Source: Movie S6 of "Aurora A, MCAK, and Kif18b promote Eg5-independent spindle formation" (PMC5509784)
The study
The authors study how human cells build a bipolar mitotic spindle when the motor Eg5 is inhibited. The kinesin Kif15 can take part in this, and they ask whether the mitotic kinase Aurora A acts on Kif15, looking at one conserved residue, serine 1169, that fits the Aurora A consensus sequence.

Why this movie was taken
It is one of a set of three comparing GFP-tagged mouse Kif15 in its wild-type form, with serine 1169 changed to alanine (S1169A, cannot be phosphorylated there) and with it changed to aspartate (S1169D, phosphomimetic). This one is labelled GFP-Kif15 S1169A. U2OS cells were transfected with the construct and filmed live on a Deltavision microscope. The only signal is GFP, reporting where the Kif15 mutant is; the greyscale appears inverted, so darker should mean more GFP. Single panel, printed clock 0 to 120 min, 31 frames, about 4 min apart. No scale bar is visible. Any drug treatment is not stated for this movie.

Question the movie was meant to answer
Where in the cell is the S1169A mutant protein, and does its distribution change over the recording?

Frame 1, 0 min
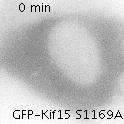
This U2OS cell still has a sealed nucleus, so it is in interphase or at most prophase, and its GFP-Kif15 S1169A is held in the cytoplasm. The reporter fills the cell body but is sparse in a large, smooth-edged oval, the nucleus. The nuclear envelope must therefore be intact, since a kinesin this big cannot diffuse through nuclear pores and evidently is not imported in quantity.

Within the cytoplasm the mutant is diffuse: I see no filaments, centrosomal foci or spindle, so most of it is probably soluble rather than riding on microtubules, although a minor bound pool could be hidden at this resolution. That fits other work in which Kif15 joins spindle microtubules only after the envelope breaks down (PMC5405935).

Kif15 is a plus-end-directed kinesin-12. In mitosis, known work shows it loading onto spindle microtubules, especially kinetochore fibre bundles, in a way that depends on TPX2 (PMC5405935), which also activates Aurora A. It helps separate the poles when Eg5 is inhibited. Crosslinking by its tetramers has been shown in vitro, whereas continuous sliding of antiparallel microtubules is proposed but was not seen with the purified motor (PMC3965211).

The alanine substitution removes one candidate Aurora A site. The test comes if the cell divides: once the envelope breaks down and a spindle forms, does the unphosphorylatable motor concentrate there or stay dispersed? This cytosolic distribution is the baseline; it says nothing yet about spindle binding.

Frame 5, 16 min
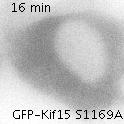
The cell is redistributing its margins while its nucleus stays sealed. The process that tapered away on one side at 0 min shortens over these 16 min into a blunt, rounded margin. On the opposite side, the lower margin beyond the nucleus advances and starts to fill a notch in the cell edge, while the upper shoulder there changes little. The cytoplasm beside the retracted side looks slightly denser in Kif15 S1169A, probably because the cell is getting thicker there rather than because the motor is accumulating on anything.

Retraction on one side with advance on the other looks more like ordinary actin and adhesion turnover in a spread cell than uniform rounding. The start of mitotic rounding, in which, in other work, cells loosen focal adhesions and build cortical actomyosin tension from prophase onward, remains possible.

The mutant still stays out of the nucleus and forms no visible filaments or centrosomal foci, so it has not yet met the conditions that would test spindle binding.

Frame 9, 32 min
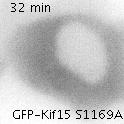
The cell keeps its nuclear envelope closed through these 16 min, so Kif15 S1169A is still confined to the cytoplasm. The nucleus excludes the mutant as clearly as before, and its small shifts in tilt and outline go back and forth with no steady trend.

The cell edge, meanwhile, keeps remodelling unevenly. The lower margin beyond the nucleus, already advancing before 16 min, fills most of the remaining notch by 20 min, while the upper shoulder on the same side draws in, most clearly after 28 min. Gain on one flank and loss on another still looks more like ordinary protrusion and retraction, probably driven by actin and adhesion turnover, than uniform mitotic rounding, though a slow prophase remains possible.

The mutant is somewhat denser beside the nucleus than toward the thin edge, and more so at 32 min along the nucleus's lower flank, which cell thickness could explain. It forms no visible filaments or centrosomal foci, so spindle binding remains untested.

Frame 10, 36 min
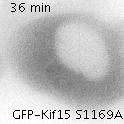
The nuclear envelope still holds Kif15 S1169A out, but the nucleus is being reshaped slightly: its lower end sits a little higher than at 32 min, by roughly a twentieth of its length, and dense cytoplasm borders its lower flank. That flank looks faintly stepped, but it was almost as flat at 32 min, so a new dent is uncertain. In prophase of other cells, dynein and centrosomal microtubules can indent the envelope before it breaks down. That is only a guess here, since neither centrosomes nor chromatin are labelled, and a nucleus tilting or being pressed would look the same.

The mutant looks denser in the cytoplasm bordering that flank, and the cell's outline is a bit more compact. Thickening as the cell draws in could explain both, which keeps early mitotic rounding in play alongside ordinary edge movement. The added density is broad, with no distinct focus or fibre, so it does not show the motor loading onto microtubules.

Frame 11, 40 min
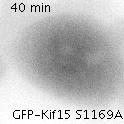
The nuclear envelope has broken down, so the cell has entered mitosis. Kif15 S1169A floods the space it was excluded from at 36 min, and the sharp nuclear border is gone within a single 4 min step. Entry this fast and complete fits loss of the barrier, probably through Cdk1-driven disassembly of pores and lamina, better than nuclear import. The cell also rounds abruptly in the same step, pulling in its margins on several sides at once, as mitotic cells do. That contrasts with the uneven edge movement earlier, much of which may have been ordinary, and suggests that the slight compaction at 36 min was late prophase.

The mutant is now as dense in the former nuclear area as around it, or slightly denser, with a couple of faint paler patches that may be condensed chromosomes excluding it; chromatin is unlabelled, so that is a guess. The slight central density could be early microtubule binding or just the thickest part of a rounding cell. I see no clear poles, asters or fibres, but the motor now has access to chromosomes and assembling spindle microtubules, so the real test begins.

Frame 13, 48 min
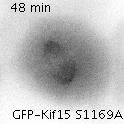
Kif15 S1169A is now gathering on what is almost certainly a forming bipolar spindle. Two faint densities joined by a curved band emerge by 44 min, 4 min after envelope breakdown was visible. By 48 min they are two stronger, broad masses with a paler gap between them. Cell thickness cannot explain a paired pattern like this, so the motor is probably binding microtubules in the two half-spindles.

Each mass is a patch rather than a point, which suits binding along spindle fibres better than at centrosomes alone. The gap probably holds chromosomes, though neither they nor tubulin are labelled. The lower mass is larger, perhaps because the spindle is tilted. Much of the mutant remains diffuse in the cell, which has rounded up further.

In this cell, then, phosphorylation of S1169 is not strictly required for recruitment. Endogenous Kif15 could help by co-assembling with the mutant, and whether loading is weaker than normal needs the wild-type movie.

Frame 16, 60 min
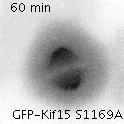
The spindle has organised into a metaphase-like bipolar structure, and Kif15 S1169A keeps loading onto it. Both half-spindles become denser against the cytoplasm, the lower one by 52 min and the upper one catching up by 60 min. Levelling of a tilted spindle could even out the two halves, but it should also spread them apart in the image, and they stay about equally far apart. Continued motor loading therefore explains the gain at least as well.

The gap sharpens into a straight pale band by 52 min, probably the aligned chromosomes, which leave little room for motor. The constant spacing of the halves means this is not anaphase separation. Their axis turns modestly, by about 15 degrees, between 56 and 60 min, perhaps through cortical dynein pulling on astral microtubules.

The mutant is densest on the poleward sides, although Kif15 walks toward plus ends. Converging microtubules could explain that, or TPX2, which stalls Kif15's stepping in vitro while strengthening its grip on the microtubule (PMC3965211). The wild-type and S1169D cells filmed alongside show the same bias, so it is not a property of the alanine mutant. Losing S1169 phosphorylation therefore does not prevent strong accumulation on the spindle here, though a diffuse pool remains.

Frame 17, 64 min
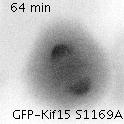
The cell has entered anaphase: the two Kif15 S1169A-bearing half-spindles jump apart within this single 4 min step, their centres now roughly half as far apart again as at 60 min. The straight pale band between them has disappeared, as expected if the aligned chromosomes split and left the equator, which strengthens the earlier metaphase-plate reading. Separase probably cut cohesin after the checkpoint was satisfied, about 24 min after envelope breakdown was seen, so this cell built a working bipolar spindle while expressing the mutant.

The mutant stays on both poleward masses, but each shrinks and the lower one pales. Shortening kinetochore fibres would leave it less lattice to bind; falling Cdk1 activity may also release some motor, and tilt or focus could add to the loss. The upper mass is arched, open toward the equator, perhaps around chromatids.

The space between the masses is now diffusely grey, either soluble motor refilling it or weak binding to midzone microtubules. No cleavage furrow is evident yet.

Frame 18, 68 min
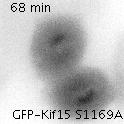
The cell is now in cytokinesis: a furrow that was absent at 64 min has pinched it into two rounded daughters joined by a broad neck. The cleft cuts in from both sides between the two Kif15 S1169A masses, across the line joining them. Such placement fits midzone signalling through centralspindlin, Ect2 and RhoA to a ring of actin and myosin II, known from other work but unlabelled here.

The half-spindles also move about half as far apart again as the whole cell lengthens. This suggests anaphase B, with midzone sliding and cortical pulling as likely drivers.

The mutant narrows to a short bar in each daughter, lying across the division axis, with a slightly paler zone on its equatorial side that may be chromatids. It has thus probably stayed on shrinking polar microtubules while much of it is diffuse. Faint patches lie between bars and furrow, but no dense band crosses the neck, so strong midzone binding is not evident.

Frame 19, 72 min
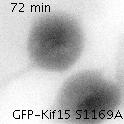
The furrow has finished closing: the broad neck of 68 min is gone within this 4 min step, and a pale gap now separates two rounded daughters. The contractile ring probably constricted fully onto the compacted midzone. That need not mean abscission, since in other work furrowing leaves daughters joined by a thin midbody bridge that is cut later (PMC4284674). No Kif15 S1169A density marks such a bridge here, so the mutant shows no obvious midbody enrichment, though a thin or out-of-focus bridge could be missed.

The polar masses also draw slightly further apart, and the short bars give way to broader, softer densities in both daughters. These are about as dense at their centres as the bars were, so the motor has spread over a wider zone rather than clearly left it. Polar microtubules splaying or disassembling as Cdk1 activity falls could do this. The bars may also have moved out of focus in these thick, round cells, although the cell margins stay as sharp as at 68 min. Neither daughter yet has a clear pale nucleus excluding the mutant, so nuclear reassembly cannot be judged.

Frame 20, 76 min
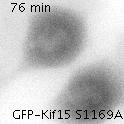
Both daughters are leaving mitosis: Kif15 S1169A loses its last polar concentration, and nuclei are probably re-forming. In the upper daughter, the central density of 72 min gives way to a paler, uneven interior surrounded by denser cytoplasm. The lower daughter's strong density also fades, leaving a weaker pale area inside. Defocus alone would not turn the densest part of a cell paler than its surroundings, so real release from disassembling spindle microtubules now looks more likely than it did at 72 min.

The pale interiors are probably compact chromatin wrapped by new envelope, which shuts the mutant out again. This is 12 min after anaphase was first seen, in line with envelope resealing in other human cells. Their borders are still indistinct, so complete sealing is not shown.

The daughters also become less round, with faint margins extending at their edges, perhaps the start of respreading. No Kif15 S1169A-rich midbody is visible between them.

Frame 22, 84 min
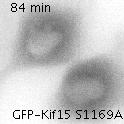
Both daughters have rebuilt nuclei that shut Kif15 S1169A out again. The vague pale interiors of 76 min become distinct ovals ringed by denser cytoplasm by 80 min, and they persist at 84 min, which confirms the earlier reading of nuclear re-formation. The upper nucleus lies elongated across the former division axis, as expected if envelope wrapped the flat disc of segregated chromatids.

The lower nucleus widens between 80 and 84 min, probably as import through new pores and chromatin decondensation swell it. It stays greyer than its sister, perhaps from cytoplasm above or below it in these still-thick cells.

The mutant is now broadly cytoplasmic, with no polar bars. The denser crescents beside the nuclei look like thick cytoplasm rather than microtubule binding. The upper daughter pales, consistent with flattening, though bleaching could contribute. The gap between the daughters narrows by nearly half from 80 to 84 min while the cells' centres stay about equally far apart, so their margins are respreading toward each other. No Kif15-rich midbody is visible between them. The mutant's spindle association has therefore reversed with mitotic exit.

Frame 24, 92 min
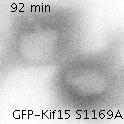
The daughters are respreading into interphase shape while their nuclei grow, and Kif15 S1169A stays cytoplasmic. The upper nucleus swells from the slanted oval of 84 min into a larger, rounder, paler area by 92 min, which supports continued import and chromatin decondensation. The rim of cytoplasm around it thins and fades, as expected of a flattening cell, though bleaching may add to this.

The lower nucleus now excludes the mutant more clearly, so its earlier greyness was probably overlying cytoplasm. The densest cytoplasm there moves from the side facing the sister, still dense at 88 min, to the far side by 92 min, while the nucleus shifts toward the sister. That suits thick cytoplasm rearranging around a repositioning nucleus better than motor held on a stable microtubule array.

The pale gap between daughters fills in as their margins meet. Deep notches remain on both sides, so this looks like contact or overlap, although partial furrow regression cannot be strictly excluded. No Kif15-rich midbody is evident.

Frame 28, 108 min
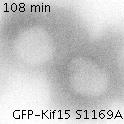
The daughters continue into early G1 form, flattening while the lower nucleus catches up with its sister, and Kif15 S1169A remains cytoplasmic. The lower nucleus changes from the flattened oval of 92 min to a round profile by 100 min, then enlarges and clears further by 104 min, with little more change by 108 min. Continued nuclear import and chromatin decondensation probably drive this, helped by the cell flattening and the nucleus turning its broad face toward the objective.

The dense crescent outside that nucleus fades into an even rim from 96 min onward. This supports the earlier view that it was thick cytoplasm rather than motor on a stable microtubule array, though bleaching may contribute.

Cytoplasm between the nuclei broadens into a continuous sheet and the notches become shallower. Respreading daughters that overlap would look like this, but with no visible boundary, furrow regression is harder to dismiss than at 92 min; a membrane marker would decide. The nuclei stay about equally far apart. No spindle-like or midbody enrichment of the mutant returns.

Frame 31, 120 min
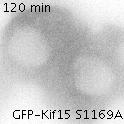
The daughters remain in early G1, keeping Kif15 S1169A out of their nuclei while they rearrange their interiors. The nuclei shift apart, mostly by 112 min, and then hold that spacing. The upper cell's outer margin draws inward as its nucleus moves toward it, so this looks more like nuclear repositioning than the whole cell crawling away. Actin and microtubule forces probably drive both, but neither is labelled.

The cytoplasm between the nuclei widens and fills the lower notch further, while the upper notch persists. Nuclei in a binucleate cell often end up close together, so their separation weakly favours two overlapping daughters over furrow regression, though no boundary is visible.

Over the recording, the mutant goes from cytoplasmic, to spindle-enriched after envelope breakdown, to cytoplasmic again after anaphase. S1169 phosphorylation is therefore dispensable for visible spindle loading in this cell, although endogenous Kif15 may help; any quantitative difference needs the wild-type and S1169D movies.

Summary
In this U2OS cell, compartment boundaries and microtubule state together set where Kif15 S1169A can act. From 0 to 36 min the intact nuclear envelope keeps the mutant cytoplasmic and diffuse. By 40 min the envelope has broken down, the cell rounds abruptly and the motor floods the former nuclear space. By 44–48 min it gathers on two half-spindles, which strengthen through 60 min around a pale band, probably aligned chromosomes. Other work shows that Kif15's spindle loading depends on TPX2 (PMC5405935). Kif15 tetramers crosslink microtubules in vitro (PMC3965211), which probably supports bipolarity.

The half-spindles separate in anaphase by 64 min, about 24 min after breakdown was seen. A furrow is present at 68 min and looks closed at 72 min. The mutant stays on polar structures through 68 min, spreads into broader but still dense polar zones at 72 min and disperses by 76 min, probably as spindle microtubules disassemble and Cdk1 activity falls. Nuclei excluding it are distinct by 80–84 min, then enlarge as the daughters respread, and the motor remains cytoplasmic to 120 min.

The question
The movie answers this clearly for one cell. S1169A is cytoplasmic before mitosis (0–36 min), enters the nuclear space at breakdown (40 min), concentrates on both half-spindles (48–60 min), stays poleward in anaphase (64–68 min) and returns to the cytoplasm (76–120 min). Its distribution therefore does change, and phosphorylation of S1169 is not strictly required for visible spindle loading. The wild-type and S1169D cells filmed alongside go through the same sequence, with anaphase 20–24 min after breakdown was first seen.

How strongly it loads may differ. Before anaphase the spindle signal reaches about 1.6 times the surrounding cytoplasm here, at least 2 times in the wild-type cell (where the display saturates) and about 3 times in the S1169D cell. With one cell each, and unknown expression, focus and display settings, this is only a hint that the alanine mutant binds less well. Endogenous Kif15 could carry the mutant, and other sites could matter. With drug treatment unstated, division here does not show that the mutant can replace Eg5.

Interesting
1. This plus-end-directed motor is densest poleward at 60–64 min, arching around one side in anaphase. Wild type and S1169D share the bias, so S1169 does not set it, whereas other work describes Kif15 as uniform along kinetochore fibres (PMC3965211). Microtubule density or TPX2, which stalls its stepping in vitro, could explain it. I am fairly sure of the bias, not its cause. Image tubulin, TPX2 and a centrosome marker together, normalise Kif15 to tubulin, and repeat after TPX2 depletion.

2. The mutant stays polar through 68 min, then disperses by 76 min without obvious midbody enrichment; the other two cells also lose their polar signal after division and show no obvious midbody. Release may follow kinetochore-fibre loss or dephosphorylation elsewhere on the motor. I am confident of the dispersal, but a thin midbody could be missed. Use z-stacks, and try stabilising anaphase microtubules or inhibiting mitotic-exit phosphatases.

3. Cytoplasm between the daughters becomes continuous by 108–120 min. Overlapping, respreading daughters are likelier than furrow regression, which would leave a binucleate cell, and the wild-type and S1169D daughters merge in outline in much the same way, but confidence is low. Use a membrane marker and photobleach one side to test for shared cytoplasm; score many cells across all three constructs.

